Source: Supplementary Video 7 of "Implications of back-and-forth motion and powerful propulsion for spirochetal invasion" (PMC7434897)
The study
The authors film single Leptospira cells at a border between liquid and agar, and separately measure swimming force by holding a microbead attached to a cell with optical tweezers. Leptospira are thin spiral bacteria (about 20 µm long, 0.14 µm wide) driven by two flagella lying inside the cell envelope, one per cell end.

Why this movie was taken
It is a control for the force measurements. Leptospira kobayashii, a non-pathogenic species, was mixed in motility buffer with 1.0 µm carboxyl latex beads, which stick to cells spontaneously without any linker, and placed in a glass chamber at about 23 °C. Here a cell with an attached bead is not held by the laser trap. Single-panel dark-field view, greyscale, no fluorescent marker: cells and beads appear bright by scattered light. No clock or scale bar is printed. Force recordings in the study were made at 500 frames per second, but the rate of this file is not stated; the 1 µm beads give only a rough size guide.

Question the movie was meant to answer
How does a cell carrying a bead move when it is not trapped, and does the bead affect its swimming?

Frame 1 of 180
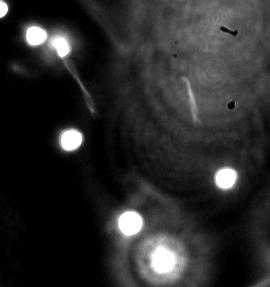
Each Leptospira cell is a thin helical body with a short flagellum anchored near each end, enclosed between the inner and outer membranes. From other work, the ion-driven motors turn these flagella inside the envelope, bending the ends and rolling the cell body in the opposite sense. A leading end in a spiral shape and a trailing end in a hook shape give net thrust, while matching ends tend to spin the cell in place. At this scale inertia is negligible, so thrust is balanced at once by viscous drag. A 1 µm bead stuck to the outer surface adds drag, and without the trap the motors work only against that load and the fluid.

Here one cell extends from a bead, or a tight pair, near one of its ends, which looks like attachment, although overlap is possible. A second cell lies without a bead in contact, an unloaded comparison. A blurred, bent filament beside the lower beads is probably another cell out of focus, perhaps carrying one of them. The visible cells look short beside the beads, partly because scattered glare enlarges the beads and cell ends may leave focus. One frame cannot show which cells are swimming or which beads are truly bound.

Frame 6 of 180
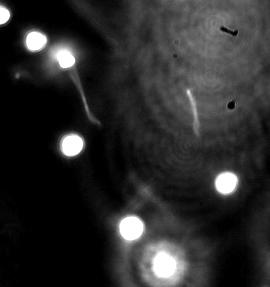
Both in-focus cells appear to be swimming, and the loaded one seems to tow its bead cluster. The loose beads all shift together the same way, so the chamber or fluid is drifting. Beyond that drift, the bead-carrying cell advances along its axis, free end leading, by roughly a third of a bead's apparent width. The bead at its rear moves with it and separates from the neighbouring bead, which strengthens the case for attachment. The unloaded cell travels in nearly the same direction, but its step is too small and its bent ends too changeable to say which cell is faster.

The loaded cell's free end alternates between a lens-shaped double outline and a single bent profile. This fits a flagellum-bent end gyrating fast enough to blur within one exposure. The bead cluster alternately elongates and rounds up, probably because it swings around as the body rolls. The unloaded cell's trailing end also bends and straightens, as a rotating hook would in projection, though rotation sense and exact end shapes remain unresolved.

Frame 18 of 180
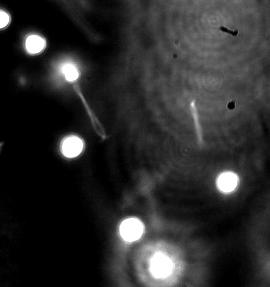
The loaded cell keeps swimming and hauling its bead, and at this stage the load does not visibly hold it back. Its free tip and bead cluster advance together by a little over half an apparent bead width, keeping their spacing. The strong common drift has nearly stopped: two beads, probably stuck to the glass, shift only slightly and together, while the others also jitter in differing directions as Brownian motion would make them. That makes firm attachment of the towed bead likely. The unloaded cell covers a similar or slightly shorter distance along its axis, but two cells cannot measure the cost of drag.

The loaded cell's leading end still switches between a double outline and a bent profile, consistent with its flagellar motor gyrating that end throughout. The unloaded cell's trailing end also keeps changing its bend, and neither cell reverses. A blurred cell beyond the upper beads slides the opposite way, so the cells are not simply carried by flow.

A faint flickering spot beside the upper bead sometimes shows a short bent outline. It is left behind as the towed bead advances, so it is more likely a separate, steeply tilted cell than the loaded cell's rear end.

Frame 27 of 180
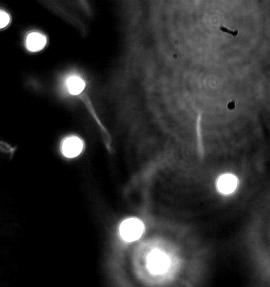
The loaded cell keeps towing its bead at an undiminished pace: its free end and bead both advance by slightly more than half an apparent bead width, in less time than the previous interval's similar distance. The unloaded cell covers almost the same ground, so drag from the load still produces no obvious slowing. Two loose beads stay fixed, probably stuck to the glass, while others shift slightly in differing directions.

A third cell swims into view from the side, its forked or looped leading end probably gyrating. Its course runs across those of the other two, which favours self-propulsion over drift.

The loaded cell's leading end changes from an open outline to a narrow line, then a bend, as a continuously turning spiral end would in projection. The faint spot moves by about half a bead width, but mostly across the loaded cell's course, and it blurs while the bead draws level and passes it. A rear end of the same cell should keep its place behind the bead, so a separate small or steeply tilted cell leaving focus fits better.

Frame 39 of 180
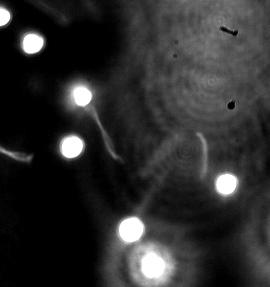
The loaded cell keeps hauling its bead forward, but now covers less ground than its unloaded neighbours. Its bead and free end advance by a bit over half an apparent bead width, while the unloaded cell and the third cell each travel about four-fifths. Extra drag from the bead could explain this, since thrust must balance drag at once, but cell-to-cell variation or motion out of the focal plane could too.

The unloaded cell's rear end bends to one side, straightens, then hooks to the other, as a hook turned by the trailing flagellum would in projection. More of the third cell enters, its leading end alternating between a loop and a narrow profile. The blurred filament by the lower beads separates into two cells: one slides away along its axis, and the other swings by about 30 degrees. The nearest bead does not move with either, so it is probably not their cargo.

The faint spot stays near the upper bead and fades as the towed bead moves on, so it is not the loaded cell's rear end.

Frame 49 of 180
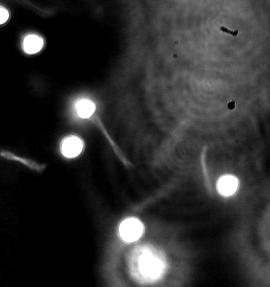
The loaded cell keeps towing its bead, and the unloaded cells no longer outpace it clearly. Its bead and free end advance by just over half an apparent bead width, while the unloaded neighbour and the third cell each cover between a half and three-fifths. The gap in the previous interval therefore does not repeat, which fits momentary fluctuation better than a fixed cost of drag. The loaded cell also turns its heading by several degrees. An off-axis load might pull it round, but rotational diffusion or its own end bending could do the same. Its free end hooks, straightens and hooks again, so gyration continues under load.

Of the two blurred cells, one keeps moving away, against the in-focus cells' general direction. The other goes on swinging the same way, by about 20 degrees, with its near end close to a stationary bead, possibly held there. The blurred cell near the upper beads keeps retreating. These divergent courses argue against bulk flow carrying the cells. The unloaded cell passes close to a loose bead without visibly capturing it.

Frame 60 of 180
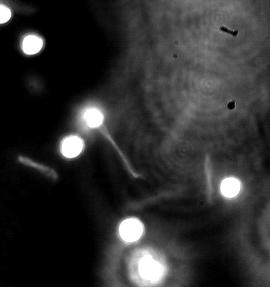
The loaded cell keeps towing its bead steadily, its bead and free end each advancing by just over half an apparent bead width. The unloaded neighbour now slows to about a third of a bead width as it turns and passes a loose bead, while the third cell covers roughly three-quarters. The earlier lag therefore cannot be assigned to bead drag alone, since unloaded cells also vary. The neighbour's slowing could reflect weaker thrust, a nearby surface or swimming partly out of focus. The loose bead shifts only slightly away from it, so a gentle push, fluid flow or Brownian motion all remain possible.

The third cell, now wholly visible, has widened ends around a narrow middle, briefly replaced by a single curve. This fits both flagella gyrating their ends while the midbody stays near the axis. The loaded cell's free end also still hooks and forks. The blurred filament swings and its near end drifts off the stationary bead, weakening the idea that it was held there.

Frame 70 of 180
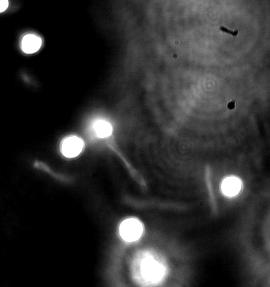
The loaded cell keeps pulling its bead at the pace of the last interval, free end and bead each advancing about three-fifths of an apparent bead width. The unloaded neighbour recovers to about the same distance, and the third cell covers slightly more. The spread between cells therefore again matches or exceeds any visible cost of the load, and the steady towing suggests motor thrust is well sustained.

The towed bead passes close beside a stationary bead without slowing or catching, so this neighbour adds no obvious hindrance. The loaded cell's free end opens from a sharp hook to a narrow tip and then a widened outline, consistent with continued gyration. The third cell's leading end dims, probably tilting out of focus.

The blurred filament turns by roughly 25 degrees with little net travel, again in the same sense as before. Repeated turning one way suggests an active torque more than rotational diffusion; one end held, or body rolling against a nearby surface, could provide it, but its ends are too blurred to tell.

The spot near the upper bead sharpens into a short bright body, probably the same small or tilted cell coming back into focus.

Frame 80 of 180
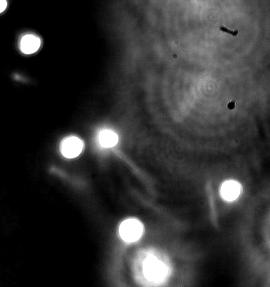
The loaded cell keeps towing its bead, advancing roughly half an apparent bead width, slightly less than before. Its bead shifts sideways and progresses unevenly rather than gliding, as an off-axis load would if the body rolled, though Brownian jitter and shape changes in the scattered light could contribute. The free end passes from a hook to a straight line and then a forked outline, so gyration continues under load and the leading end does not swap.

The unloaded neighbour speeds up slightly to about two-thirds of a bead width, and the third cell again covers about seven-tenths. The loaded cell is now the slowest of the three, but the margin is within the variation already seen between unloaded cells. The loose bead beside the neighbour shifts slightly along the cell's course, perhaps dragged by local flow, perhaps by diffusion.

The blurred filament turns by about 25 degrees, ending roughly parallel to the loaded cell. The approaching cell's flow might contribute, but the filament was already turning in this sense at a similar rate, so an active torque of its own is the better guess.

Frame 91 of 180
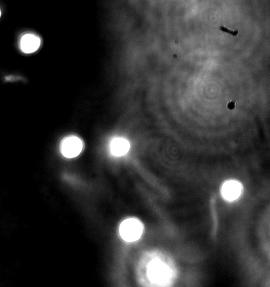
The loaded cell keeps towing its bead and is no longer the slowest swimmer. Its bead advances about three-fifths of an apparent bead width, close to both the unloaded neighbour and the third cell, so the earlier small lag was not a lasting cost of the load. The bead's path still wobbles from side to side, which rolling of the body with an off-axis load might produce, although the freest loose beads jitter by a comparable amount. The free end passes through hooked, looped and narrow outlines, so gyration continues there.

A diffuse glow behind the towed bead travels with it and changes shape, while the stationary bead lacks one. The cell's rear end could be gyrating out of focus behind the bead, but a bead lying off the focal plane could look similar.

The third cell's leading part fades further, so it is probably swimming obliquely out of focus. Near the upper bead, the small cell first seen as a faint spot is now in focus as a short body. It flexes nearly in place, then moves away against the others' heading, again arguing against bulk flow. The blurred filament turns a further 20 degrees or so in the same sense.

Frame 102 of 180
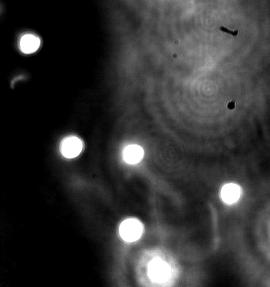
The loaded cell keeps towing its bead without visible slowing and is now at least as fast as its neighbours. Its bead and free end both advance roughly seven-tenths of an apparent bead width, against less than half for the unloaded neighbour. With the ranking reversed, differences between cells, not the load, remain the main visible source of variation. The bead travels at a slant to the body axis, as it could if an off-axis load swung round the rolling body, though roll is not resolved. The free end forks, then bends, so gyration there probably continues. The glow behind the bead shrinks while the body ahead of it blurs, so the cell is probably tilting through the focal plane; the glow may have come from the bead's own depth and not from a hidden rear end.

The blurred filament does not swing back: it turns on by about another 20 degrees in the same sense, which carries it out of line with the loaded cell. Its near end now overlaps that cell's body in projection, but the loaded cell does not stall, so firm contact is unlikely.

The short-looking cell near the upper bead flips its bend from one side to the other with little net travel, so its earlier retreat was not sustained. The third cell fades further, leaving its pace uncertain.

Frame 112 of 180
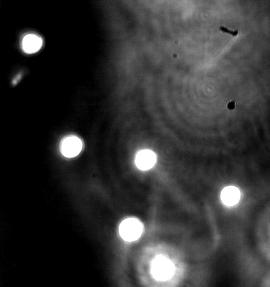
The loaded cell keeps towing its bead while its unloaded neighbour, beside the loose bead, almost stops, so the bead is plainly not what sets the pace here. The towed bead advances about three-fifths of an apparent bead width, and the free end by roughly seven-tenths. The bead moves slightly to one side of the body axis, then steps across it toward the other. The path is irregular from frame to frame and the excursions are little larger than a loose bead's jitter, so they do not show an off-axis load being carried round by a rolling body. The free end goes from hooked to narrow and then fades, probably tilting out of focus.

The neighbour's ends stay nearly in place while its body tilts slightly and its far end hooks again. Its motors may be turning with little net thrust, or a surface may be impeding it.

The short-looking cell also reshapes and reorients with little travel, from an arc to a straight stub. Matching end shapes or a tilt toward the viewer could explain that. The blurred filament keeps turning in the same sense, by about 20 degrees, with one end still over the loaded cell in projection.

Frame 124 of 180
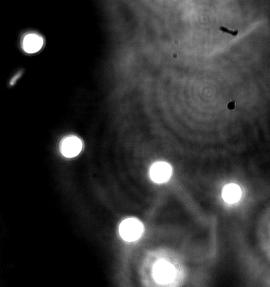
The loaded cell keeps towing its bead with no visible slowing: the bead advances steadily by almost nine-tenths of an apparent bead width over a slightly longer interval. Its free end gains less ground as it bends toward the unloaded neighbour's near end, which may reflect gyration or tilt. The two ends meet in projection without the bead stalling, so contact is unproven.

The neighbour lingers, then moves on by nearly half a bead width while its hooked end straightens, so its motility was not lost.

The blurred filament's near end keeps pace with the loaded body just ahead of the bead, while its far end lags and the filament turns by roughly 25 degrees. This could look like dragging at one end, but the turn has the same sense and much the same rate as before the two cells met, so it needs no pull from the loaded cell.

The defocused cell that earlier parted from this filament advances along its axis on the far side, away from the loaded cell, again arguing against bulk flow. The short-looking cell alternates compact and elongated profiles with little travel.

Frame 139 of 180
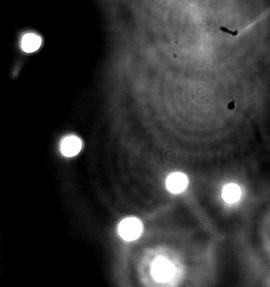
The loaded cell still tows its bead, although a little more slowly: bead and free end each advance about five-sixths of an apparent bead width over a somewhat longer interval. The bead barely moves at first, then progresses with small sideways steps, which Brownian jitter could cause as well as an off-axis load. The free end is seen in line with the neighbour's near end, then extends past it as a narrow tip before bending again. The two cells do not entangle or stall, so probably only their projections cross.

The neighbour moves on by roughly two-thirds of a bead width, confirming its recovery.

The blurred filament turns another 30 degrees or so, still in the same sense. One end lies near the loaded cell and the other beside a stationary bead, but its unchanged rate suggests it is rotating by itself in the plane of view, and neither attachment is resolved.

The far-side defocused cell covers about one and a half bead widths, faster than the loaded cell. The short-looking cell drifts toward the upper bead and fades, probably leaving focus.

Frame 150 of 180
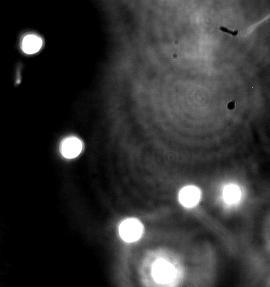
The loaded cell keeps towing its bead and regains some pace. The bead advances about three-quarters of an apparent bead width, in less time than it took for the previous five-sixths, and the gain is spread fairly evenly over the interval. A slight common shift of the loose beads accounts for little of it. The cell body turns by several degrees and blurs, so its free end probably tilts out of focus. The unloaded neighbour is too indistinct to serve as a speed comparison.

The blurred filament's near end is left behind as the towed bead moves on, so it was not attached to the loaded cell. The filament turns by only about 10 degrees, more slowly than before but still in the same sense.

The short-looking cell did not leave for good: it sharpens again, its end hooking as it shifts away from the upper bead, as a gyrating end tilting back into focus would.

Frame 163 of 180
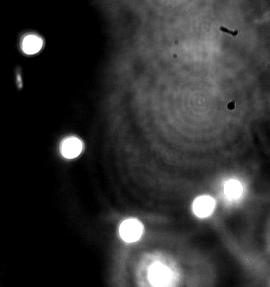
The loaded cell keeps towing its bead about three-quarters of an apparent bead width, a little slower than the last interval's pace but without stalling. Its blurred body turns by roughly ten degrees while the bead moves at a slant to it. This could come from an off-axis load on a rolling body or from rotational diffusion; the end shapes are too defocused to tell. The bead nears a loose bead, which shifts away by about a fifth of a bead width. A large defocused bead moves in a different direction, so Brownian motion remains as likely as a push.

The blurred filament turns another 20–25 degrees, now well clear of the towed bead and still in its original sense, passing behind or above a stationary bead. Turning that persists without the loaded cell points to a torque of the filament's own, perhaps from rolling against a surface or from one part being held; steady one-way turning is hard to explain by diffusion.

The far-side defocused cell slides out of view along its axis, still moving away. The short-looking cell flips its tilt with little travel, again suggesting rotation without net thrust.

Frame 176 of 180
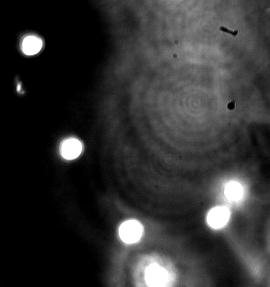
The loaded cell keeps towing its bead at an unchanged pace, about three-quarters of an apparent bead width, past the loose bead. Their glare merges for much of the passage, yet the loose bead barely moves beyond a small shift shared by all the beads, so it is neither captured nor clearly pushed. The towed bead first advances at a slant to the body, then turns more nearly along it as the body swings by five to ten degrees. An off-axis load on a rolling body could do this, though no complete roll is resolved. The free end reappears as a widened glow, perhaps still gyrating out of focus.

The short-looking cell flips its bend and moves about a third of a bead width away from the upper bead, so it sometimes gains net thrust. The blurred filament turns on in the same sense by about 20 degrees, across the stationary bead in projection. Since it first separated from the other blurred cell it has swept well over half a turn without reversing, so it behaves like a cell rotating nearly in place.

Across the movie, the loaded cell never reverses or loses its bead, and shows no lasting slowdown. A small drag cost remains possible, since this cell was not seen swimming without its bead.

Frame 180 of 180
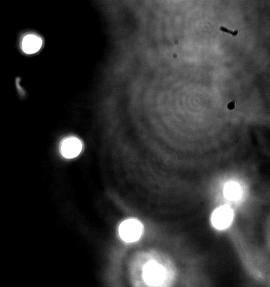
The loaded cell is still swimming with its bead attached as the movie ends, and its free end is still changing shape. Relative to a small shift shared by all the beads, the towed bead slips sideways first, then turns more along the body, gaining only about a sixth of an apparent bead width. Four frames are too few to call that slowing, and the sideways-then-forward order again fits an off-axis load carried by a rolling body, though Brownian motion could produce so small a step. The free end alternates between a broad glow and a narrow hook, as it would if its flagellum kept it gyrating near the edge of focus. The loose bead beside the cargo does not follow it, so there is still no sign of capture.

The short-looking cell switches between compact and curved profiles with almost no travel, so its recent gain in thrust was not sustained and may have been only a change of shape or tilt.

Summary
From other work, two flagella inside the envelope bend the ends of *Leptospira* and roll its body; unlike end shapes give net thrust, which viscous drag balances at once [PMC8837006]. Here one cell tows a bead from frame 1 to 180 without reversing or losing it. The bead travels about ten apparent bead widths, slightly faster on average after frame 91 than before, with short-term jitter and a shared chamber shift in the first few frames. Its course bends by roughly 30 degrees over the movie. The cell's free end leads, switching between hooked, looped and narrow profiles until defocus hides the detail, consistent with gyration under load. An unloaded neighbour swims just as far up to frame 91, nearly stops between frames 102 and 112, then recovers by frame 139. A third cell enters from the side around frame 27 and fades after frame 91. A short-looking cell stays near the upper bead throughout, defocused as a faint spot around frames 22–60 and then flexing with little travel. A blurred filament turns steadily one way. Loose beads mostly stay put while cells take different courses, so the towing is active swimming.

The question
The untrapped cell swims steadily with its bead, which follows a slightly uneven path. Any effect on speed is too small to see: between frames 1 and 91 the loaded cell and its unloaded neighbour cover nearly equal distances, and the loaded cell's lag in frames 27–39 does not persist. Frames 139 and 180 show the towing sustained. The movie clearly shows that swimming continues, but only partly answers whether the bead affects it. A rough drag estimate for a straight 20 µm cell suggests that a 1 µm bead adds about a third to its drag, so at fixed thrust it might slow by about a quarter. The unloaded cells vary by more than that, the neighbour looks shorter than the loaded cell, and the loaded cell is never seen without its bead. With no frame rate or scale, and beads enlarged by glare, absolute speed cannot be measured.

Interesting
Between frames 91 and 180 the loaded cell travels roughly 15 degrees off its visible body axis. An off-axis bead could pull on the rolling body, but a hidden rear end, tilt or a nearby surface could contribute. I am fairly sure of the slant, unsure of the cause; the bead's sideways jitter shows no clear rhythm of body roll. Three-dimensional tracking with beads bound at different positions would test this.

The loaded cell keeps the same leading end throughout. Load might stabilise the motors' rotation pattern, but the recording may simply be too short; confidence is low. Compare reversal rates before and after bead attachment, at a known frame rate.

From about frame 24 to 176 the blurred filament turns through roughly 300 degrees, about 2 degrees per frame, without reversing or travelling far. It kept turning before, during and after its apparent contact with the loaded cell, so that cell was probably not dragging it. I am confident of the one-way turning, unsure of the cause: rolling against the glass or one held point could supply the torque. Imaging it in focus, at varied distances from the glass, would separate these.

